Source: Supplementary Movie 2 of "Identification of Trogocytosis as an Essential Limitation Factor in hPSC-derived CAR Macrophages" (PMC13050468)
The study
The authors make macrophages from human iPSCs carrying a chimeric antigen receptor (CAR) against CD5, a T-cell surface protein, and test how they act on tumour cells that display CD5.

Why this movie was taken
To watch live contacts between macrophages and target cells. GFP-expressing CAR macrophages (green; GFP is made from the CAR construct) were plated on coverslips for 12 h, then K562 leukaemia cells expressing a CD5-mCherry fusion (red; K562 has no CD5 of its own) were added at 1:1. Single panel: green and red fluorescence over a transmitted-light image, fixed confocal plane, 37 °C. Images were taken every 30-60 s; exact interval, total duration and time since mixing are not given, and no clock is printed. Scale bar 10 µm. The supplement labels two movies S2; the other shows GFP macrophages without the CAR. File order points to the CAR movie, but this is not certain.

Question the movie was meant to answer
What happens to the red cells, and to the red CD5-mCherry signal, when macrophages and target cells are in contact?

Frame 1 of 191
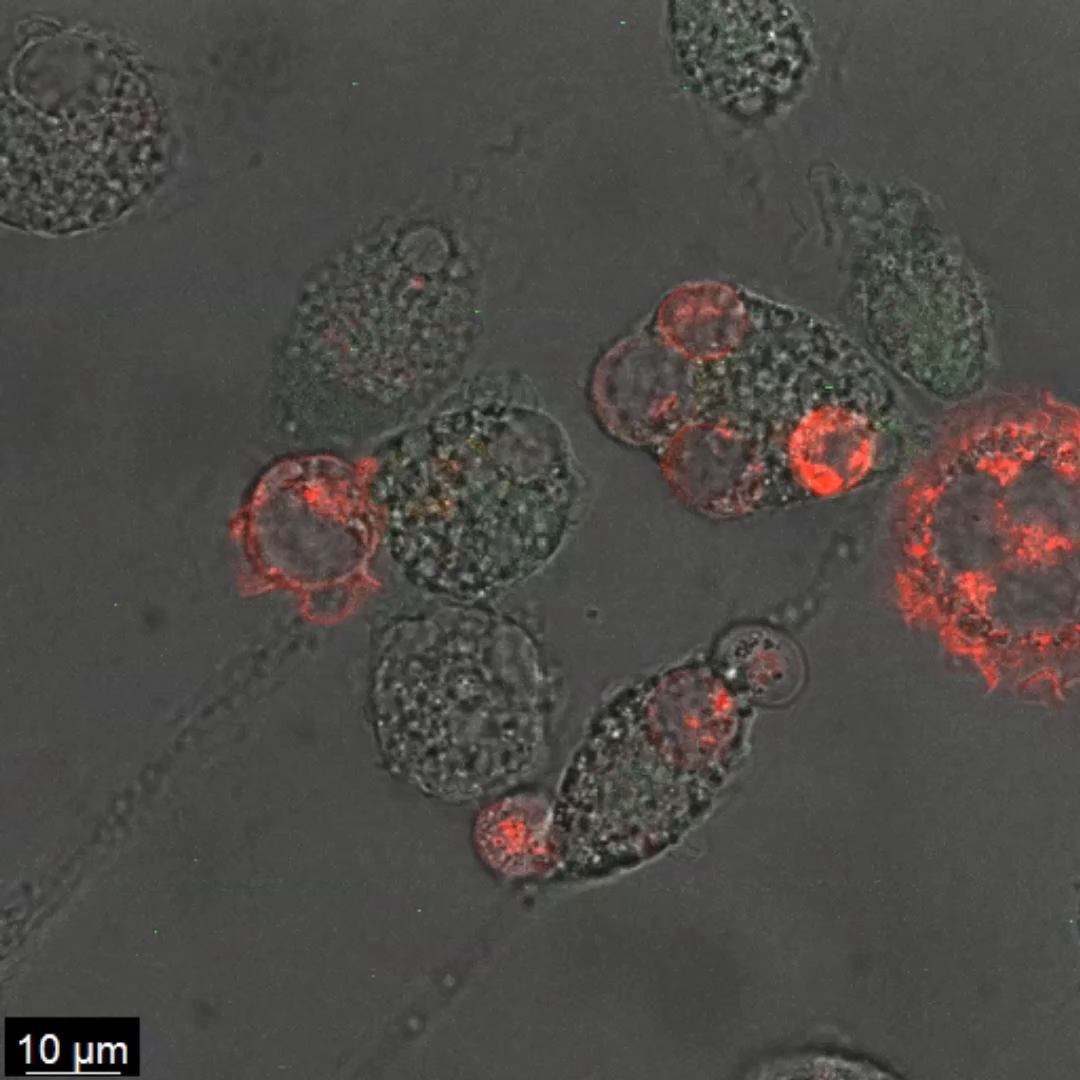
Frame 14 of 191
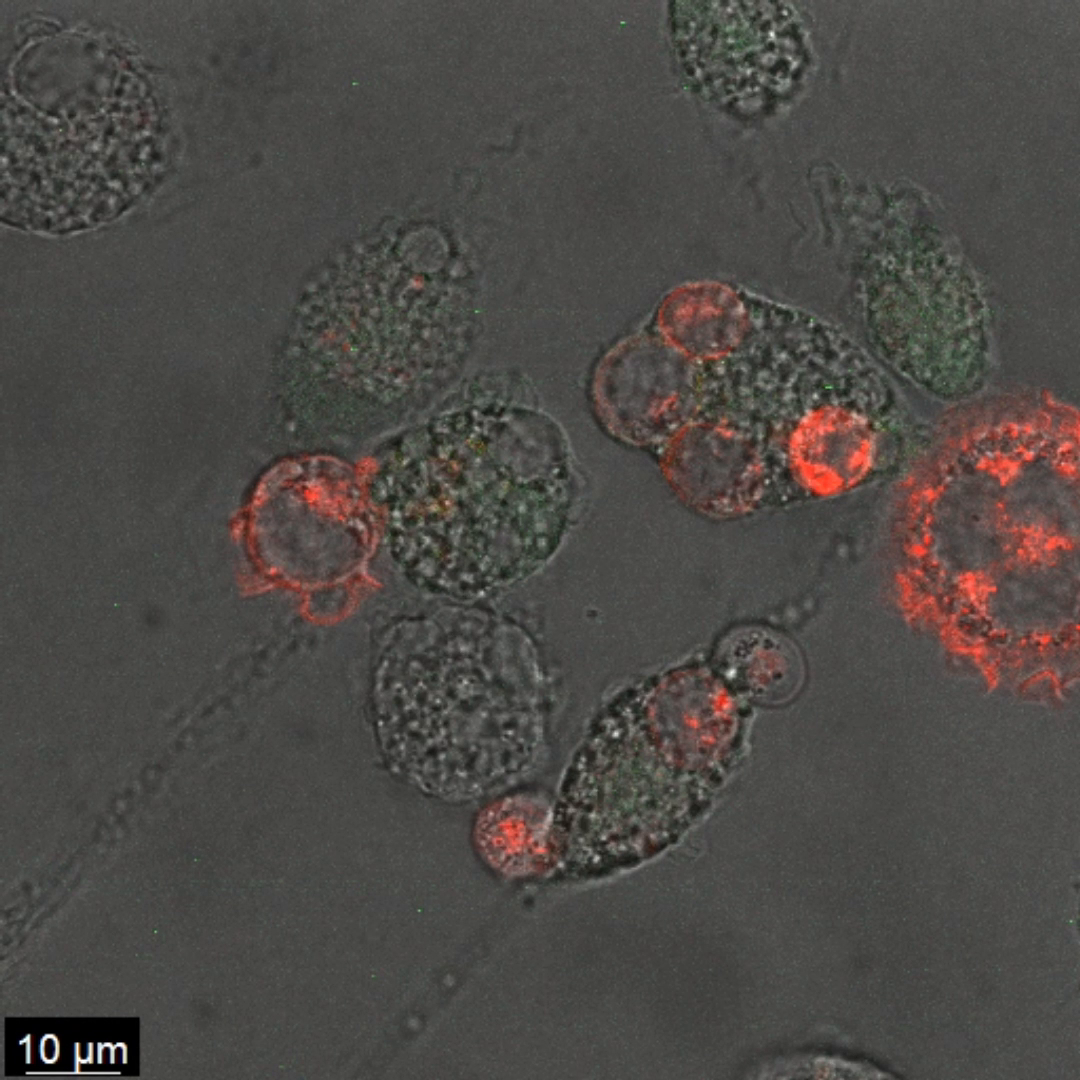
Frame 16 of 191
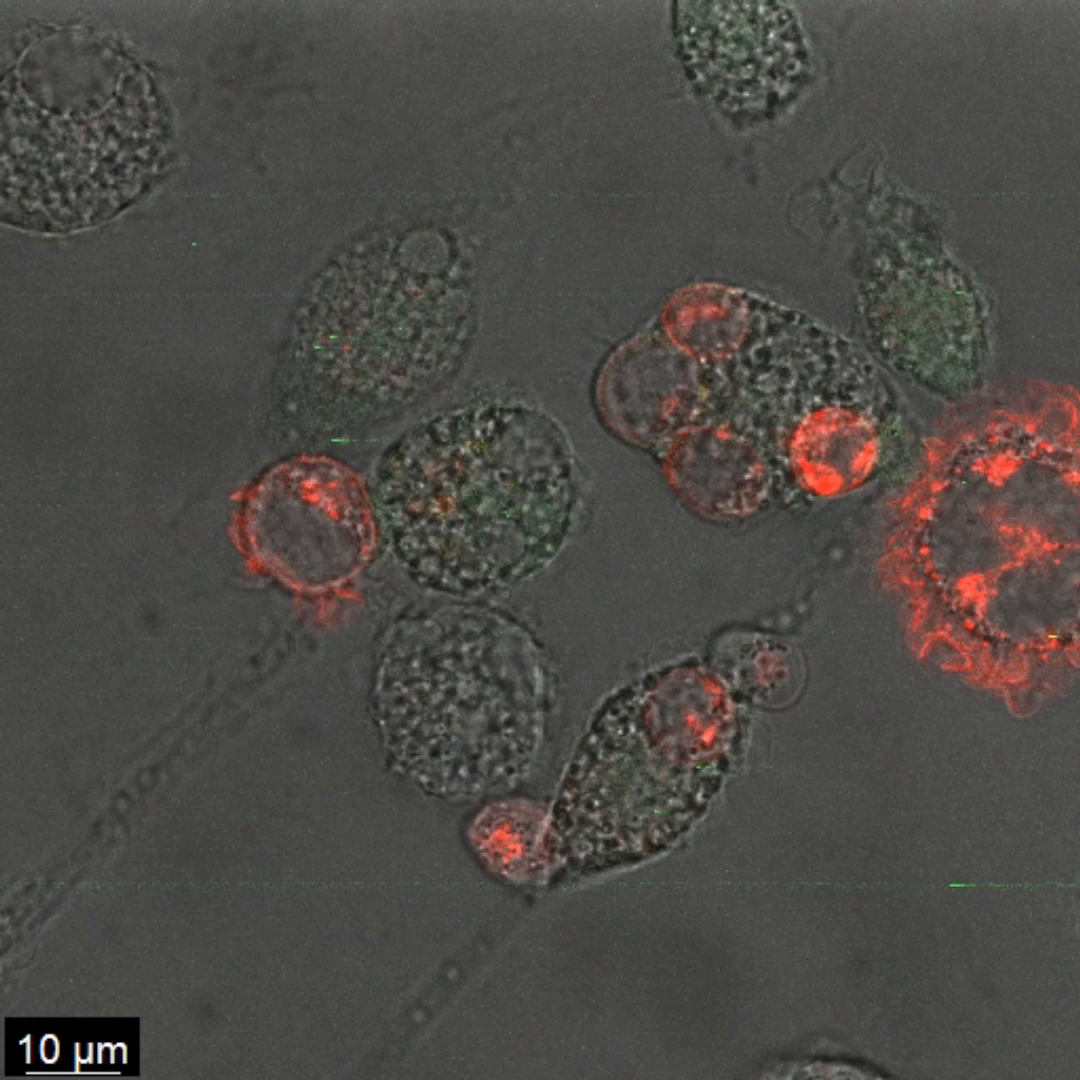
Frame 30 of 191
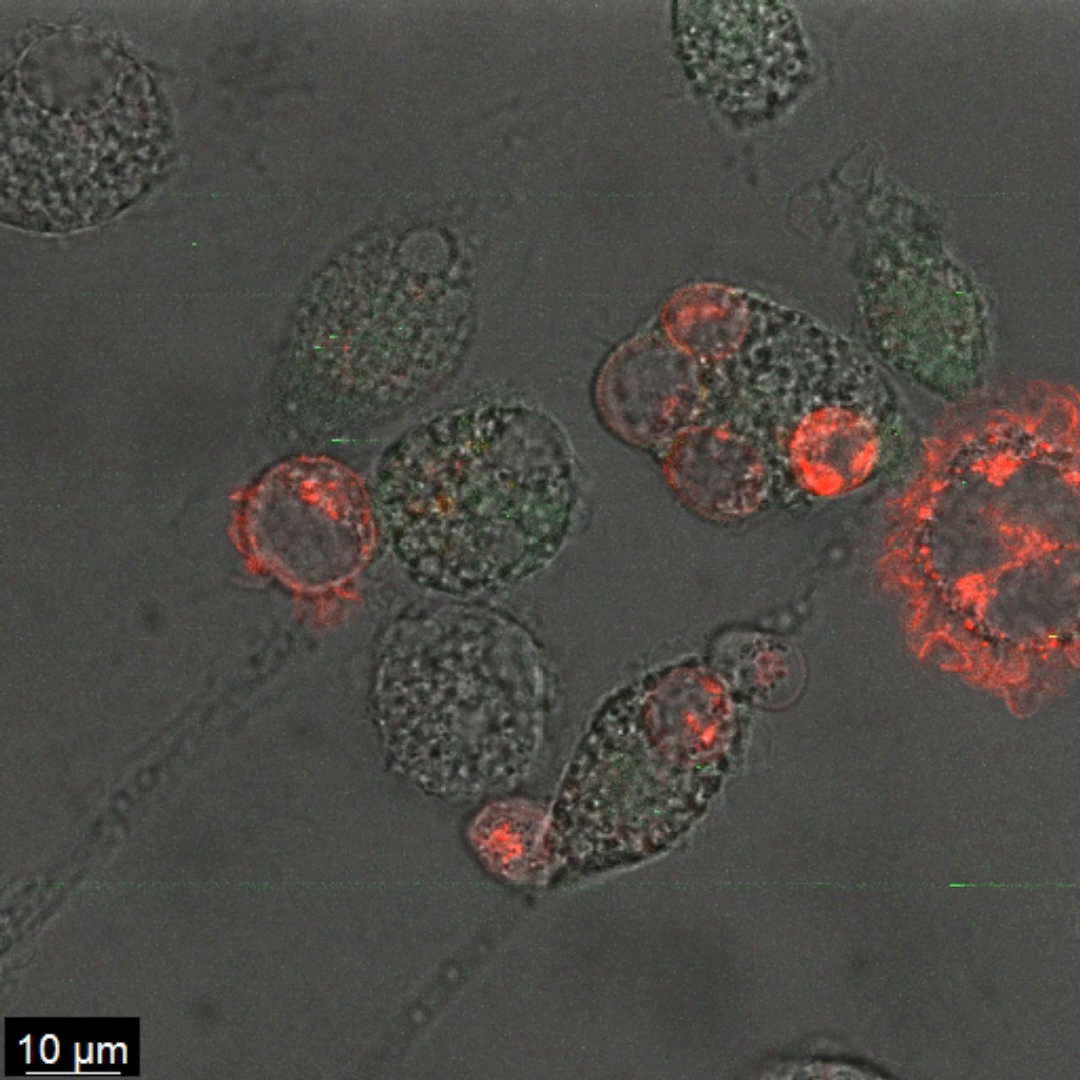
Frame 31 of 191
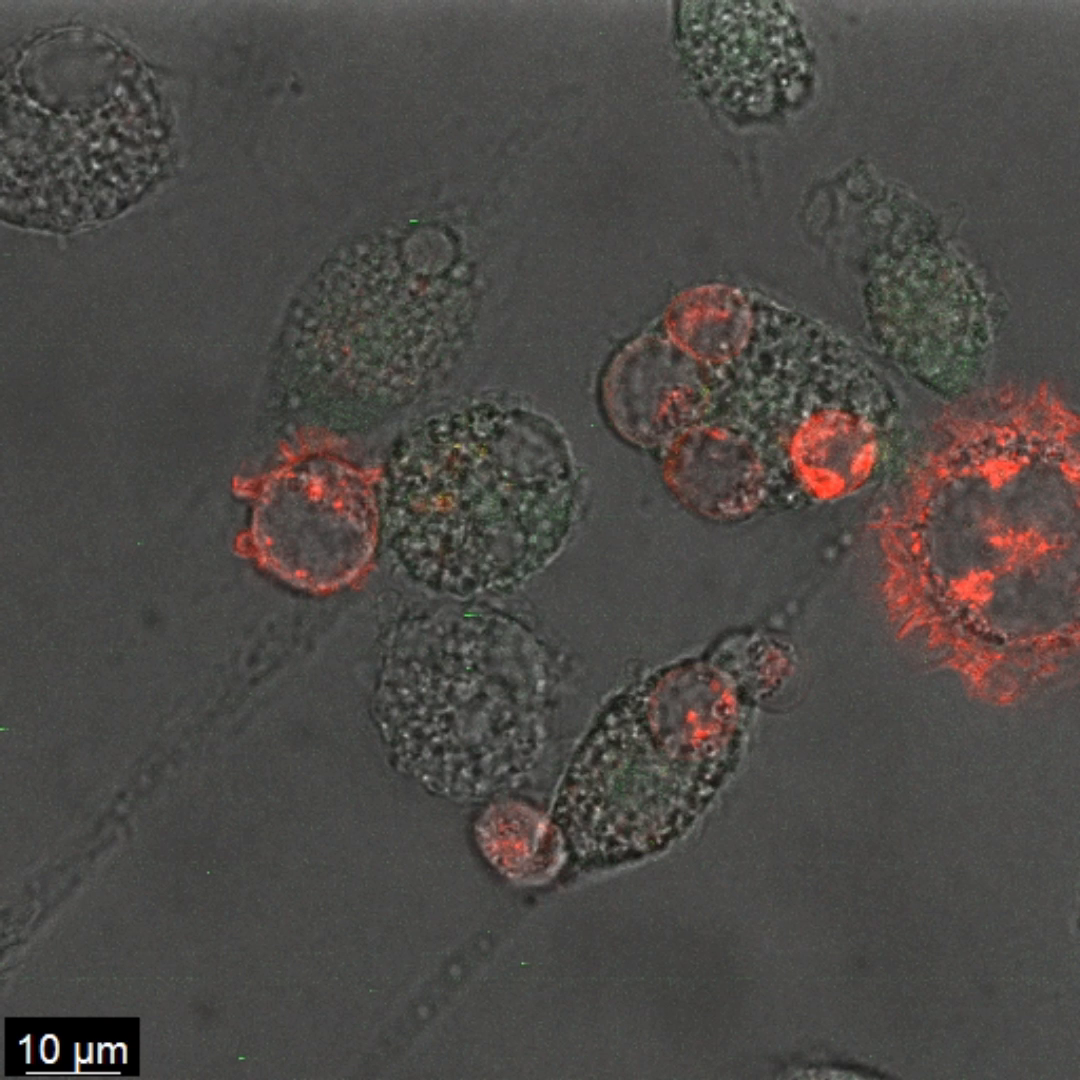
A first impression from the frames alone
Four targets travel as a firmly held load while the host contracts its loaded end. Frames show the three dim CD5-mCherry bodies shifting about 5 µm toward the opposite end of the host. The bright body and host cytoplasm shift about 3 µm, the host front 1-2 µm, and most neighbours about 1 µm or less. The graded displacement means the loaded rear is being drawn in, not that the field is drifting. Inference: the macrophage moves multi-cell cargo by rear contraction and may be creeping toward another target, since the gap to the large K562 cell narrows. Three bodies bulge the host edge with no visible outer macrophage layer, so this could be transport of a surface rosette rather than of phagosomes.

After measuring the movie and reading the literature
Loaded macrophage draws in its rear
One macrophage holding four tumour cells shortened by a few micrometres as its loaded rear moved toward its front, which fits ordinary slow crawling or rounding.

Three things cannot be tested from this file: whether the host contracts by myosin, whether its targets are inside or outside, and whether it is heading for another target.

What is seen is one event. Of three macrophages holding targets in this movie, one, at upper centre, draws in the end carrying three dim CD5-mCherry bodies; the other two move under 1 µm. The file has 191 frames but 13 different images, about 6-12 minutes. With six neighbour patches as reference, the dim bodies move 4.4-5.6 µm, the bright body 2.6, cytoplasm 2.9 and front 1.5 µm. Colour channels agree. Dim-to-bright distances fall 2.3-3.1 µm and dim-to-dim distances 0.8-1.0 µm, so the load is nearly, not strictly, a fixed group. The host shortens by roughly 4 µm along one axis, with little change in width. Sharpness is constant. The first reader's numbers stand.

The interpretation holds in part. The rear is drawn in, but passive rounding or loss of adhesion would give similar tracks. Forward crawling is weaker than it first looks: the front's 1.5 µm is no larger than the 2.1 µm moved by an unloaded macrophage, and the tip seems to pull back and round up late. Movement toward the large K562 cannot be called pursuit, since the K562 also shifts about 1 µm toward the host.

Where the bodies sit is unsettled. Smooth rims and bridging lines favour enclosure. A slight green excess outside dim 2 also does, but the same test finds nothing around dim 3 or around the bright body that looks internal, so it carries little weight.

The pattern was not repeated in 2 other movies. In the CAR movie one target slides against its host. In the no-CAR movie a macrophage keeps one of two K562 cells through 25 images, so lasting contact does not require the CAR and the legend's "no interaction" is too strong for that cell.

The paper passages and figures read do not describe the movement. It is nonetheless ordinary: late dim-body speed, 0.5-1.3 µm/min, is about that quoted for macrophages, whose tail retraction depends on Rho, and corpse-laden fly macrophages remain motile, the nearest known result. What is left is one more example. A z-stack with an outside-only CD5 stain would settle enclosure; myosin or ROCK inhibition would test contraction.

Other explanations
1. Passive rounding or loss of rear adhesion without net locomotion: about 30%. For: shortening along one axis, weak front advance, tip rounded at the end. Against: cytoplasm moves 2.9 µm and width does not grow.

2. Surface rosette pulled along (concerns where bodies sit; can coexist with crawling): about 40% for one or more dim bodies. For: bodies bulge; no green shell resolved on dim 3; a no-CAR macrophage keeps a target outside. Against: smooth rims, bridging lines.

3. Pull from the neighbouring K562 or a tether: about 8%. For: host tip reaches the K562 fringe, and the K562 moves about 1 µm toward the host. Against: the rear moves most, not the contacting front.

4. Stage drift, focus change or splice: about 2%. Against: unequal displacements, constant sharpness, progressive motion over 13 images.

5. Steering to the next target: cannot tell; one host, and part of the gap closes by K562 motion.

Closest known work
Nearest: PMC7612538 (opened, passages): Drosophila macrophages carrying many corpses stay motile, and corpse burden did not change basal motility. Same: a loaded phagocyte moves with its load. Differs: fly embryo, apoptotic corpses, no graded rear displacement in passages read. Left as new: only one further example, in a human CAR macrophage with tumour-cell targets.

PMC4848558 (opened, passages): macrophages ~1 µm/min; Rho-ROCK in tail retraction on flat surfaces. No cargo.

PMC6008046 (opened, passages): CAR macrophages engulf whole Raji cells, with movies; no host motility in passages read.

PMC7428013 (opened, passages): excess apoptotic cells slow fly macrophages, with no link to vacuole load in the mutant; speaks against load itself setting motion.

PMC13117700 (opened, passages): phagocytic extension moves centre and trailing edge toward the target; coupling weakens in retraction.

PMC5863766 (opened, passages): rear-driven versus front-driven movement in Dictyostelium.

PMC2011445 (abstract only): antibody-dependent macrophage rosettes with leukaemia cells, not engulfed.

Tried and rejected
Direct first-to-last matching in transmitted light failed (correlations mostly 0.1-0.3), so stepwise tracking was used. The automatic ring fit failed on dim 2 and at the ends for dim 3; outline area was clipped at the right edge. Transmitted-light fringe position did not separate enclosed from free bodies. The green-shell test did not detect the bright body that looks internal, so it cannot decide enclosure. Empty-background patches were unusable for drift, so six neighbour patches were used; the top macrophage and big K562 were left out. Drift, focus, bleaching and splicing were rejected as causes.

